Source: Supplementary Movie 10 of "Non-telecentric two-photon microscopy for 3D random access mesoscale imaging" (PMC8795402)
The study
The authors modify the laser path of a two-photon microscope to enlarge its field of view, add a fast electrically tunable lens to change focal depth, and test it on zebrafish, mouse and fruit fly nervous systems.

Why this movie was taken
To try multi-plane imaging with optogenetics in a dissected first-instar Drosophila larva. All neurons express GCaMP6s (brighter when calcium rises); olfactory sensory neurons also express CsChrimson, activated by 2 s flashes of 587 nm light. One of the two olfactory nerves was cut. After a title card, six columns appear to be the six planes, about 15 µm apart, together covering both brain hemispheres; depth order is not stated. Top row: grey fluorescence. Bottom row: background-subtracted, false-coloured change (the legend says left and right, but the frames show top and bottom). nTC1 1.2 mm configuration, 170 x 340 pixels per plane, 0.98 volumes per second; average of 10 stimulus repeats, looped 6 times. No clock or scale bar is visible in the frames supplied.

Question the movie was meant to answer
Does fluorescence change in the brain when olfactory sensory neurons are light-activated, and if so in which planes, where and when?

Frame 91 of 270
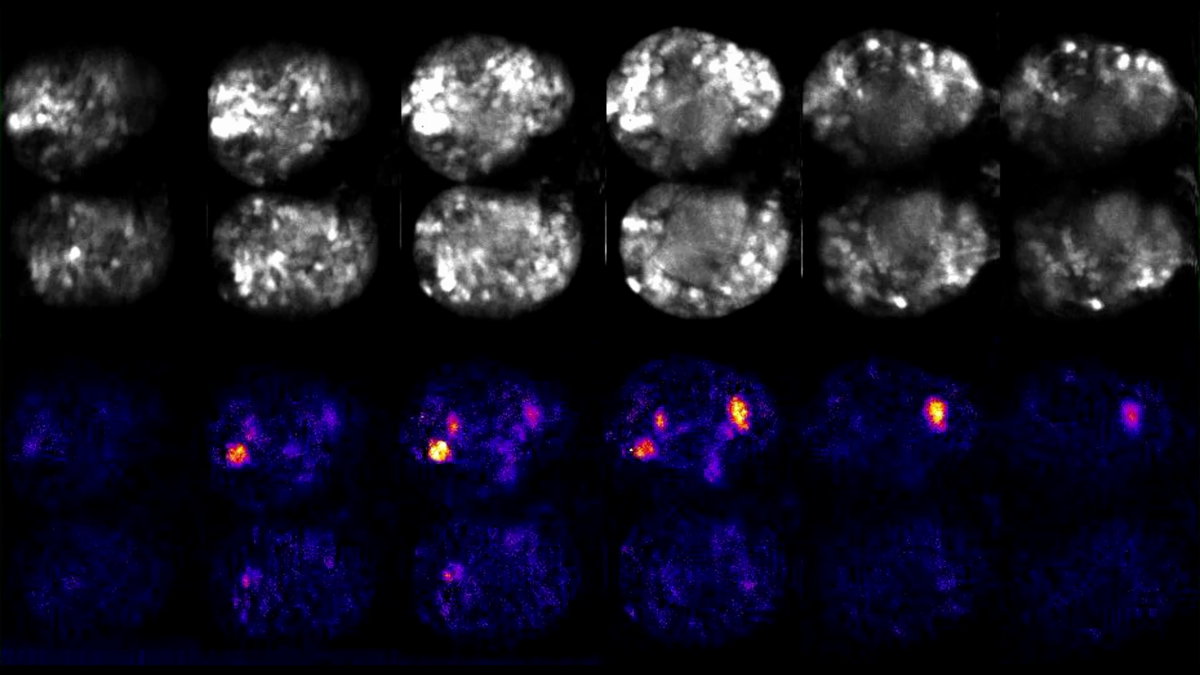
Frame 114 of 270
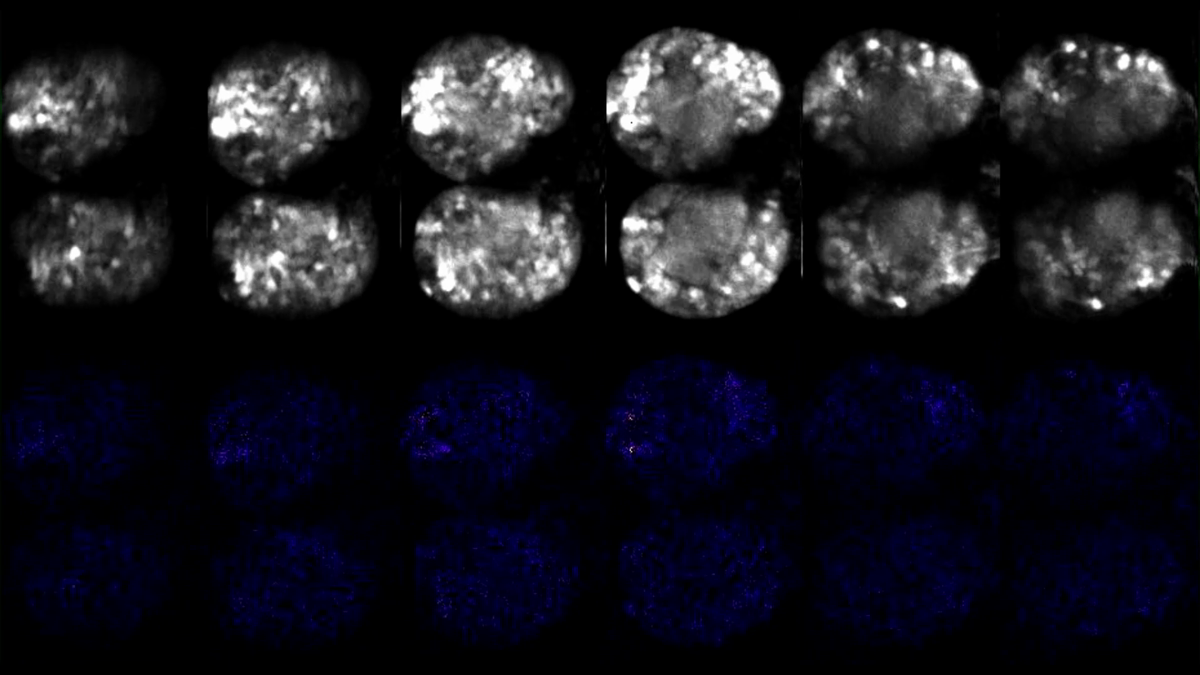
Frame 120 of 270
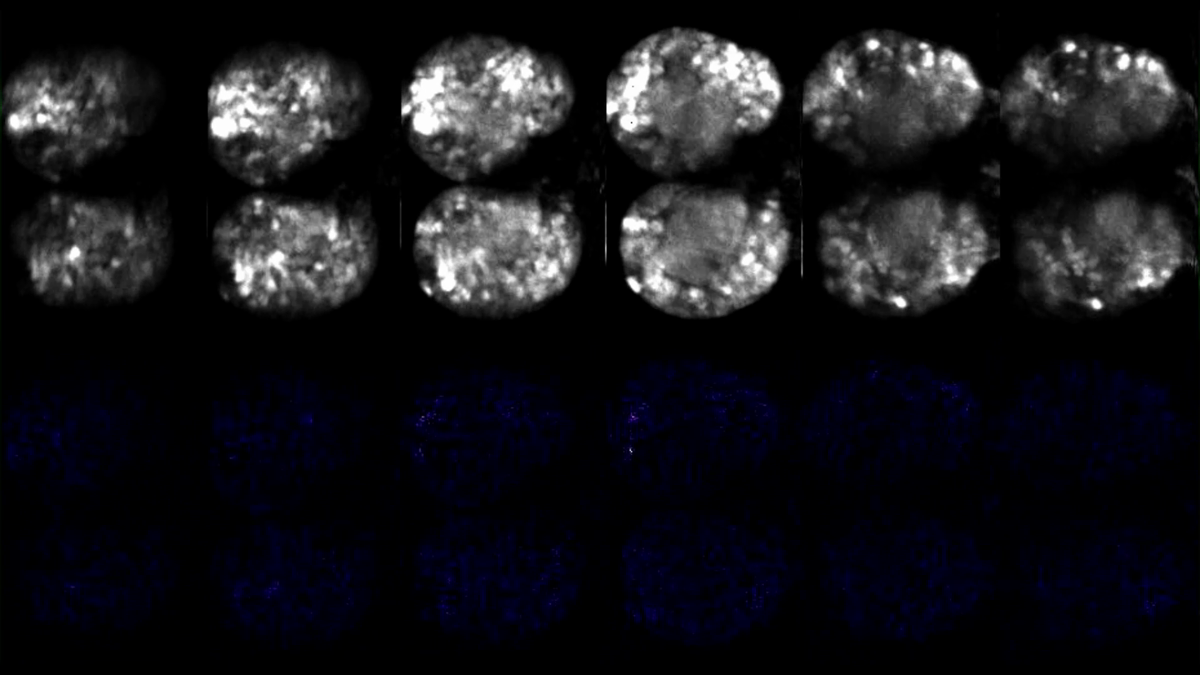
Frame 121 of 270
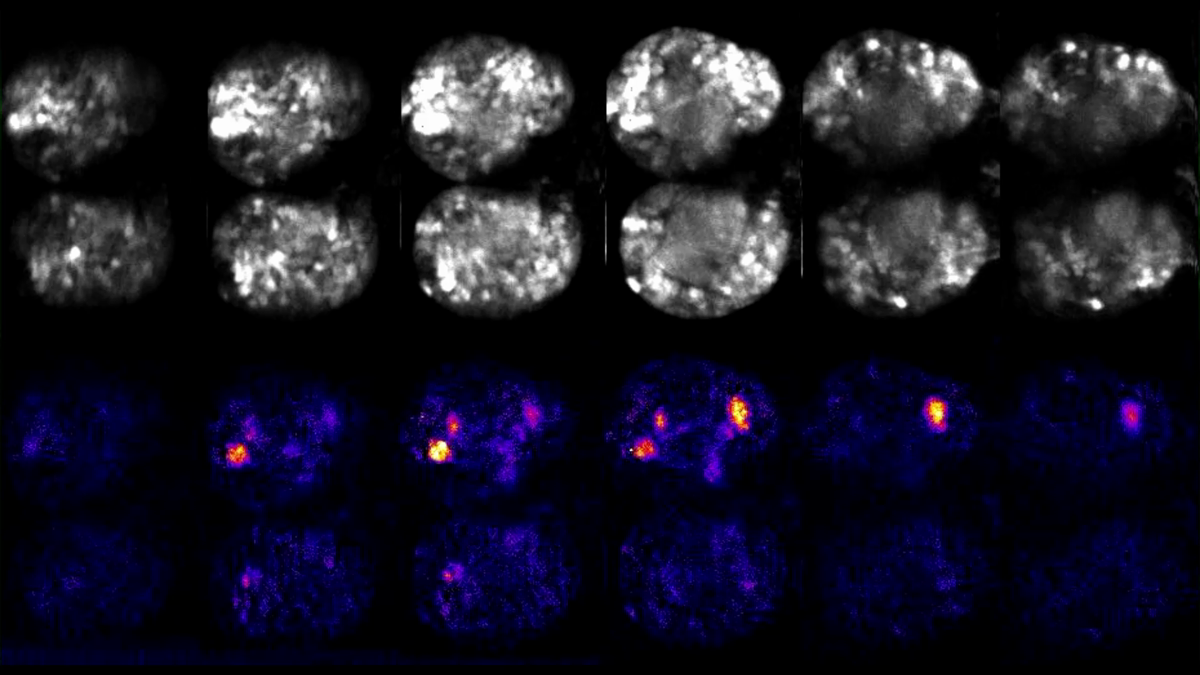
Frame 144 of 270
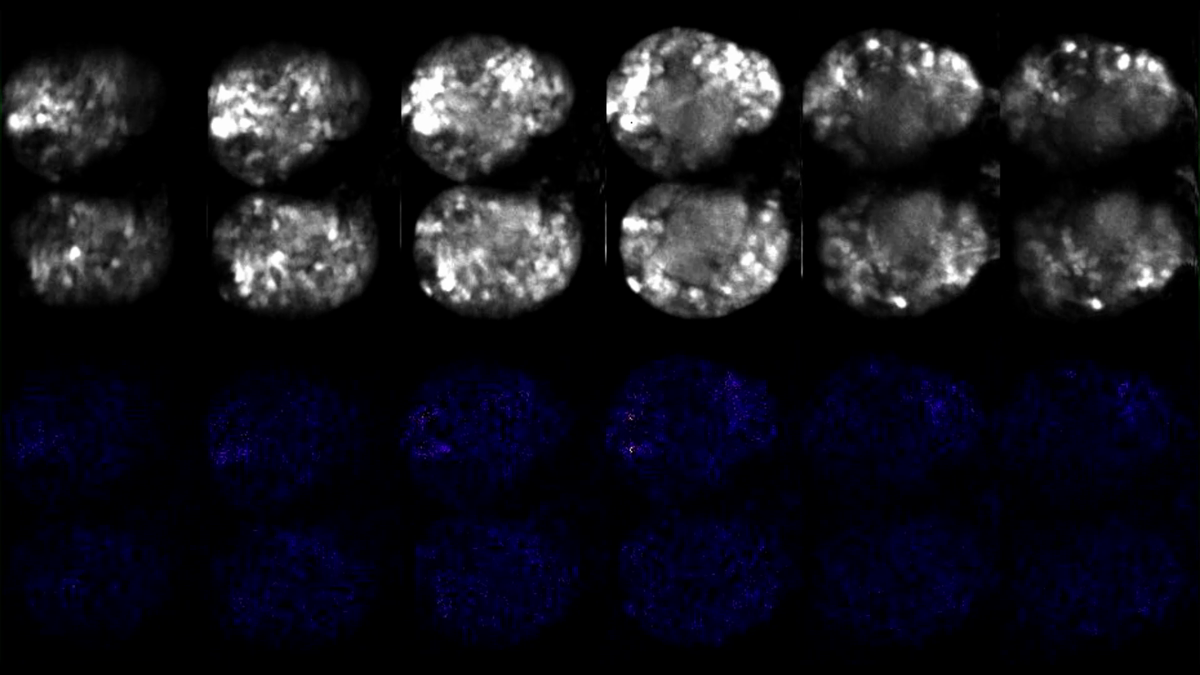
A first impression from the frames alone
The probable cut side has a calyx response too large for its lobe response. Seen: both hemispheres have mirrored foci. The weaker side reaches about half of its counterpart at the calyx-like focus but only about a fifth at the lobe-like focus. Established: almost all larval olfactory sensory axons stay on one side, but a few projection neurons are bilateral. Inference: much of the calyx activity on the cut side may arrive from the intact side through bilateral projection neurons or other crossing neurons and so bypass the local lobe. Directly lit severed terminals, incomplete cutting, a visual response, or a lobe partly outside the sampled depths could also contribute.

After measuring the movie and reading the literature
Nerve-cut brain half responds more at back
In the one fly larva filmed, with one smell nerve cut, the cut side's response keeps about 40-45% of its partner's strength at a rear spot but only about 20-25% at the front smell centre; why is untested, and twofold differences between regions are common in this brain.

The tests that would settle the cause (both nerves cut, no CsChrimson, restricted GCaMP) cannot be run on this movie. What follows is a confirmed measurement in one larva and an untested mechanism.

With one olfactory nerve cut, lighting the olfactory sensory neurons activates the antennal lobe and calyx-like and lateral-horn-like foci on the intact side, and fainter foci opposite. Fig 10h confirms that the fainter hemisphere is the cut one and marks its spots as contralateral activation. The first reader's claim is that the cut side's rear spot is too strong for its lobe.

The measurement stands. In 4 of 4 window sizes the rear focus keeps 0.42-0.46 of its counterpart and the lobe 0.21-0.26. The gap is present in 12 of 12 frames tested, including 4 of 4 without clipped pixels (double ratio 1.5-1.7), and motion does not produce it. The cited repeats are copied loops, but in Fig 10i both spots rise at 9 of 9 flashes.

Several results weaken the word "excess". The rear ratio clearly exceeds the lobe's in only 2 of 3 planes. The cut rear focus lies between the intact calyx-like and lateral-horn-like positions; set against both it falls to 0.28-0.30, although comparing whole rear regions restores 0.45 against 0.21. Most tellingly, 78 mirrored boxes have ratios with quartiles 0.28 and 1.38, so a twofold gap between two regions is ordinary here. GCaMP is in every neuron, so the intact lobe should also hold sensory terminals and local neurons that cutting removes; unequal ratios are expected (inference).

Crossing neurons are the best single explanation, at about 40%. The wiring diagram contains a bilateral 35a projection neuron and multiglomerular neurons reaching the calyx. But a study with one-sided nerve ablation found Kenyon cells nearly silent on the cut side even with an odour that drives 35a, while modulatory inputs were symmetric. Modulatory neurons are thus at least as plausible as the projection neurons the reader named. Light on severed terminals followed by compressive gain is a serious rival: LEDs lit the whole chamber.

The source paper shows the spots and plots two as z-scores, which hide the size difference; it makes no calyx-to-lobe comparison. Fig S5 does not address it. In ten searches I found no printed account of this ratio. Its ingredients are known, so it is a new case of a known kind, resting on one animal.

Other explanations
1. Light on severed sensory terminals, with compressive transfer downstream (about 20%; untested). For: LEDs in the chamber lit the whole preparation and the nerve was cut during the dissection before imaging; a small cut-lobe focus sits at the mirrored position. Compressive gain is established knowledge. Against: no direct evidence here.
2. Mismatched structures, tilt or ordinary regional variation (about 25%). For: intermediate position of the cut focus; ratios slide 0.57, 0.45, 0.26 with depth; 78-box spread. Against: front-to-back position fits the calyx, and the whole-rear comparison still gives 0.45 vs 0.21.
3. Composition (contributes under any route; inference). Pan-neuronal signal in the intact lobe includes sensory terminals and local neurons that a cut removes; the calyx has no such part, so unequal ratios need no special wiring.
4. Visual response to 587 nm or incompletely cut axons (about 10%; untested). No flashes without CsChrimson are described. Against: cut-side foci sit at or near olfactory positions.
5. Motion, bleed or display artefact (about 5%). Motion rejected; ratio persists in 4 of 4 unclipped frames.

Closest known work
Nearest: PMC13537232 (opened; Sci Adv 2026; preprint PMC12889419 seen in search only). Same: larval one-sided olfactory input by antennal-nerve ablation, contralateral calcium measured, calyx among the listed input-neuron compartments. Differs: odours, cell-type-specific GCaMP; contralateral Kenyon cells nearly silent, modulatory input neurons symmetric; no calyx-versus-lobe ratio in the passages read. Left as new: only the rear-versus-lobe ratio under light activation of all Orco neurons, in one larva.
PMC4930330 (opened; eLife 2016): L1 antennal-lobe wiring with a bilateral 35a projection neuron and multiglomerular neurons to the calyx. Same: the proposed route. Differs: no activity.
PMC10225628 (opened): MBON-a1/a2 have calyx input and output around both medial lobes, and respond to strong odour. Differs: no nerve cut in the passages read.
PMC6629933 (search result only): adult fly, bilateral odour contrast in the lateral horn.

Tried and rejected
Loops as repeats: exact copies. Motion as cause: predicted change about 0.5 grey levels or less at the cut-side spots. ImageJ Fire table for colour inversion: poor fit (median residual 36); replaced by calibration to the grey panel, which plateaus near 101. Grey panel alone: saturated on the intact rear focus. Fixed-threshold ratios depend on the threshold (rear 0.15-0.32, lobe 0.04-0.12), though rear stays above lobe; percentile ratios 0.37/0.34, 0.31/0.27, 0.38/0.19 (rear/lobe). Clipping as cause: rejected by unclipped frames. Merging the two intact rear foci as a full explanation: not upheld by the whole-region comparison. Rise and decay timing as a route test: too coarse and clipped.

